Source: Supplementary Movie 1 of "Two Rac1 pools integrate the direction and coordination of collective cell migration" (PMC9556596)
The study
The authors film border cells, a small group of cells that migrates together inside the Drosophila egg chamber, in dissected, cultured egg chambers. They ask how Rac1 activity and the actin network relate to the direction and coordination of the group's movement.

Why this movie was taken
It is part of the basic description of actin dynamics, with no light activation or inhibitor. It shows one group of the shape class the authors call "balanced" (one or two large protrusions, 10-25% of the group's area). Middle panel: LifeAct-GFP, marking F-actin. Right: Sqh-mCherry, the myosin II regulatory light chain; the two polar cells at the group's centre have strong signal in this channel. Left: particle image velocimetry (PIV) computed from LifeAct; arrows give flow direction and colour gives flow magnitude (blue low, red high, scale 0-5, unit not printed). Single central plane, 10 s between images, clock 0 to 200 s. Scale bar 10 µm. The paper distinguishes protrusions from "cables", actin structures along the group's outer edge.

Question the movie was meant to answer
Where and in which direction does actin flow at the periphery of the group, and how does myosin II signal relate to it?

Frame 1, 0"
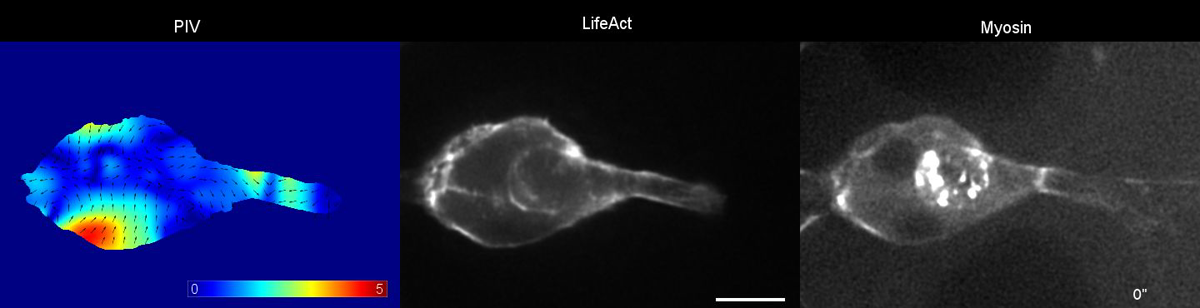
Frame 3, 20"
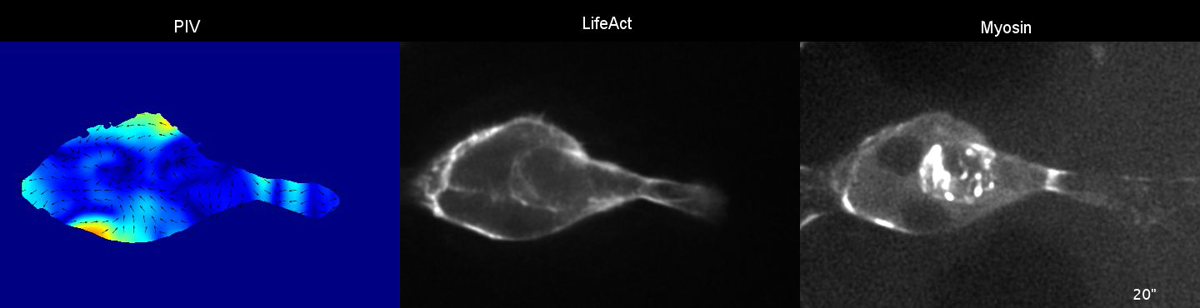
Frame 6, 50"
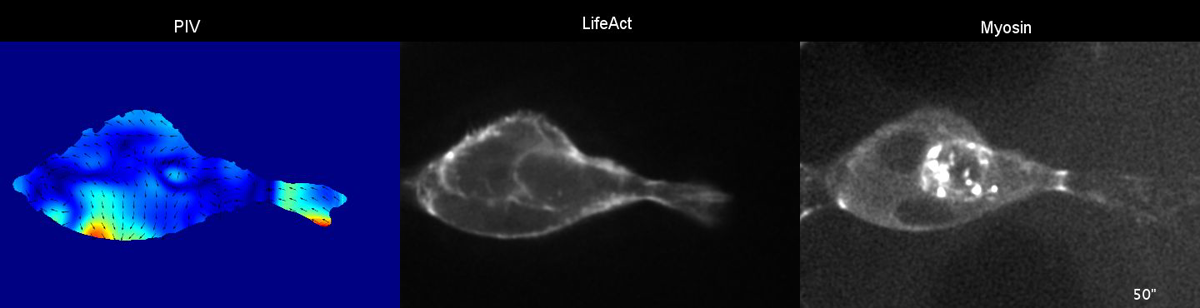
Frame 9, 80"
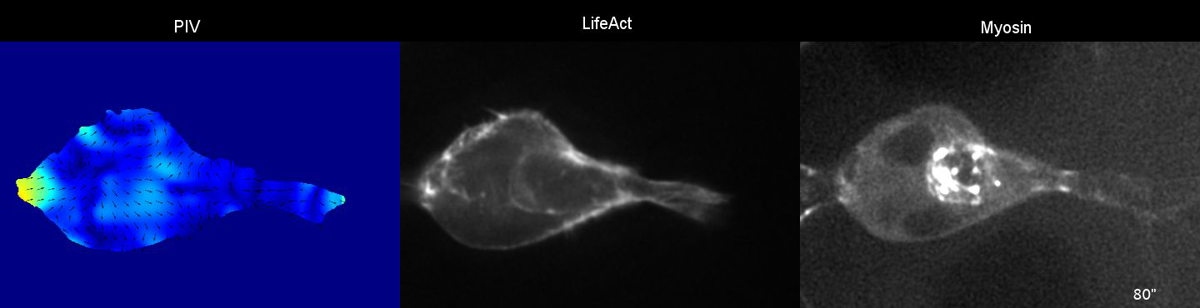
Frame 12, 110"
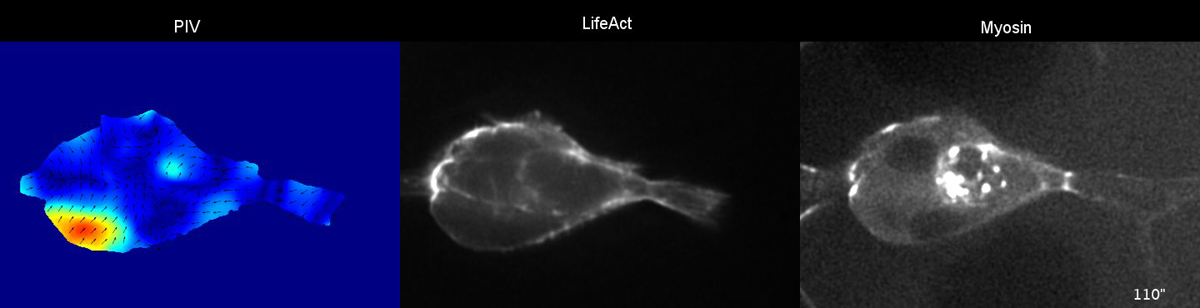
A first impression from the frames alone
Actomyosin bands repeatedly travel forward along one flank while the cortex behind them relaxes, like peristalsis. Seen: a Sqh streak with F-actin moves from the rear corner toward mid-flank at 0-40" and dissolves. A second spreads from the pole at 120", reaches mid-flank by 160" and the front half by 170-180". A rim re-forms at the rear by 190-200". The rear flank bulges outward after the first band has passed (50-90"), and a rounded, Sqh-poor rear part is again visible behind the second band at 170-180". Earlier notes estimate roughly 10-15 µm per minute, faster than the edge retreats. Inference: a directional wave of contraction and relaxation could push cytoplasm forward, in the direction of the protrusion, rather than simply squeeze. Two and a half cycles do not establish a period, and 180" is somewhat blurred.

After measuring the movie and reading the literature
Contractile bands travel forward along one flank
In one small migrating cell group, two bands of the muscle-like proteins actin and myosin ran forward along one side within three minutes, with clear outward bulging after the first and weak bulging after the second, while a third patch on that side moved rearward and the other side showed no forward band.

Limits first. One group, one plane, 200 s. The tests that the directional claim needs could not be run: volumetric imaging, photobleached marks, and a count over many groups. None of the three other movies opened has a myosin channel.

A border cell group is ringed by a contractile actomyosin cable. The first reader saw bands running forward along the lower flank, with the cortex behind relaxing. I traced each channel's own outline, because the two panels slide apart by 2 µm or more.

Two forward bands are real on that flank, in both channels. The first goes from about 10.5 to 15 µm from the rear pole in 40 s; its start is not seen. The second begins near the rear and reaches 14-17 µm by 150-160 s. Speeds are about 8 and 12-14 µm/min, from a ridge search that favoured forward steps. An unconstrained correlation also favours forward: 0.58 against 0.06 for myosin, none of 200 shuffles as large. A rim re-forms at 190-200 s but cannot be followed.

Evidence against a simple forward wave: a patch 4-6 µm from the pole moves rearward by 100 s. The upper flank has no forward band. Frame-to-frame velocities on the lower flank are mixed, actin being 34% clearly forward and 23% clearly rearward, and the second ridge stalls and then steps. The count is therefore 2 forward and 1 rearward.

The flank does contract and relax: in by 1.6 µm, out past its start by 100 s, in again. The second retraction comes earlier at the rear, in two steps. The first retraction and the bulge between are not staged rear to front, and the bulge after the second band is about 1 µm, partly in blurred frames. Inward motion correlates with myosin about 20 s afterwards, so myosin arriving first and then pulling the edge in is not shown. A peristaltic sequence is thus not established, and cytoplasmic flow was not measured.

The authors already report moving pulses: wild-type groups 'typically exhibited actomyosin pulsed movement' at the cable, with a wild-type series in Supplementary Fig. 7a. What I did not find in passages read or figures viewed is direction, speed or timing relative to relaxation. Outside it, the nearest papers opened are travelling actomyosin waves in fly fat body cells, peaking at the rear, and short-lived border cell myosin puncta.

My judgement: a clear example of a pulse movement the source names. A preferred rear-to-front stroke is an untested possibility, about 10%.

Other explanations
1. Pulses on a ring-like cable with no preferred direction; forward excess here is chance (about 0.5; compatible with the best explanation). For: 1 rearward event, upper flank without forward bands, pulses at various places in WT Supp Fig 7a. Against: the directional shuffle test, but in one movie.
2. Cable tilting or rolling through the single plane (about 0.2). For: panels drift, 180 s blurred. Against: matching edge retraction and return. Needs 3D; not run because only one plane exists.
3. Successive local pulses in neighbouring positions (about 0.2). For: second ridge stalls and steps. Against: compact first band.
4. Sliding material instead of a propagating signal: undecided. Needs marks or photobleaching; not possible in this file. Speed above the PIV colour maximum of 5 µm/min is not decisive, since PIV smooths and saturates.
5. Registration or drift artefact (below 0.05): real between panels, but each band was measured on its own contour.
6. Compression by nurse cells (about 0.1): could move the edge, does not explain the myosin band.

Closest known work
Nearest, opened: PMC9556596 (source) reports moving actomyosin pulses on the cable in WT groups. Left as possibly new: forward direction on one flank, speed, and outward return after passage, in 1 group.
PMC8547955 (opened, passages): transient Sqh puncta on border cell clusters, control lifetime 70.2 s; no travel along the edge in the passages read.
PMC12148041 (opened, passages): travelling actomyosin waves in fly fat body cells (86% of n=342 waves travel), peaking at the rear; single cells and opposite direction.
Abstract only, not opened: PMC8982894 (periodic cortical waves around mouse blastomeres), PMC5636809 (travelling myosin band in starfish oocytes), PMC12822358 (rear contractility of cables in neural crest clusters).

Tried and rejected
Fixed-threshold contour and LifeAct-weighted contour applied to Sqh failed and their kymographs were discarded; this led to the registration check. Sqh-panel edge displacement is dominated by group drift, so the LifeAct panel was used, although it is itself not drift-free. Edge-direction test not significant. The shuffle rolls 2 µm blocks in time within one movie: it tests coherence and direction here, not generality. No synthetic moving-band control was run for the correlation or local-velocity measures; the bands visible by eye served as the known case. LifeAct leading Sqh by 10 s (0.84 vs 0.68 at zero lag) is not claimed because the two reference frames differ by about 1 µm. Eight literature searches gave nothing closer.

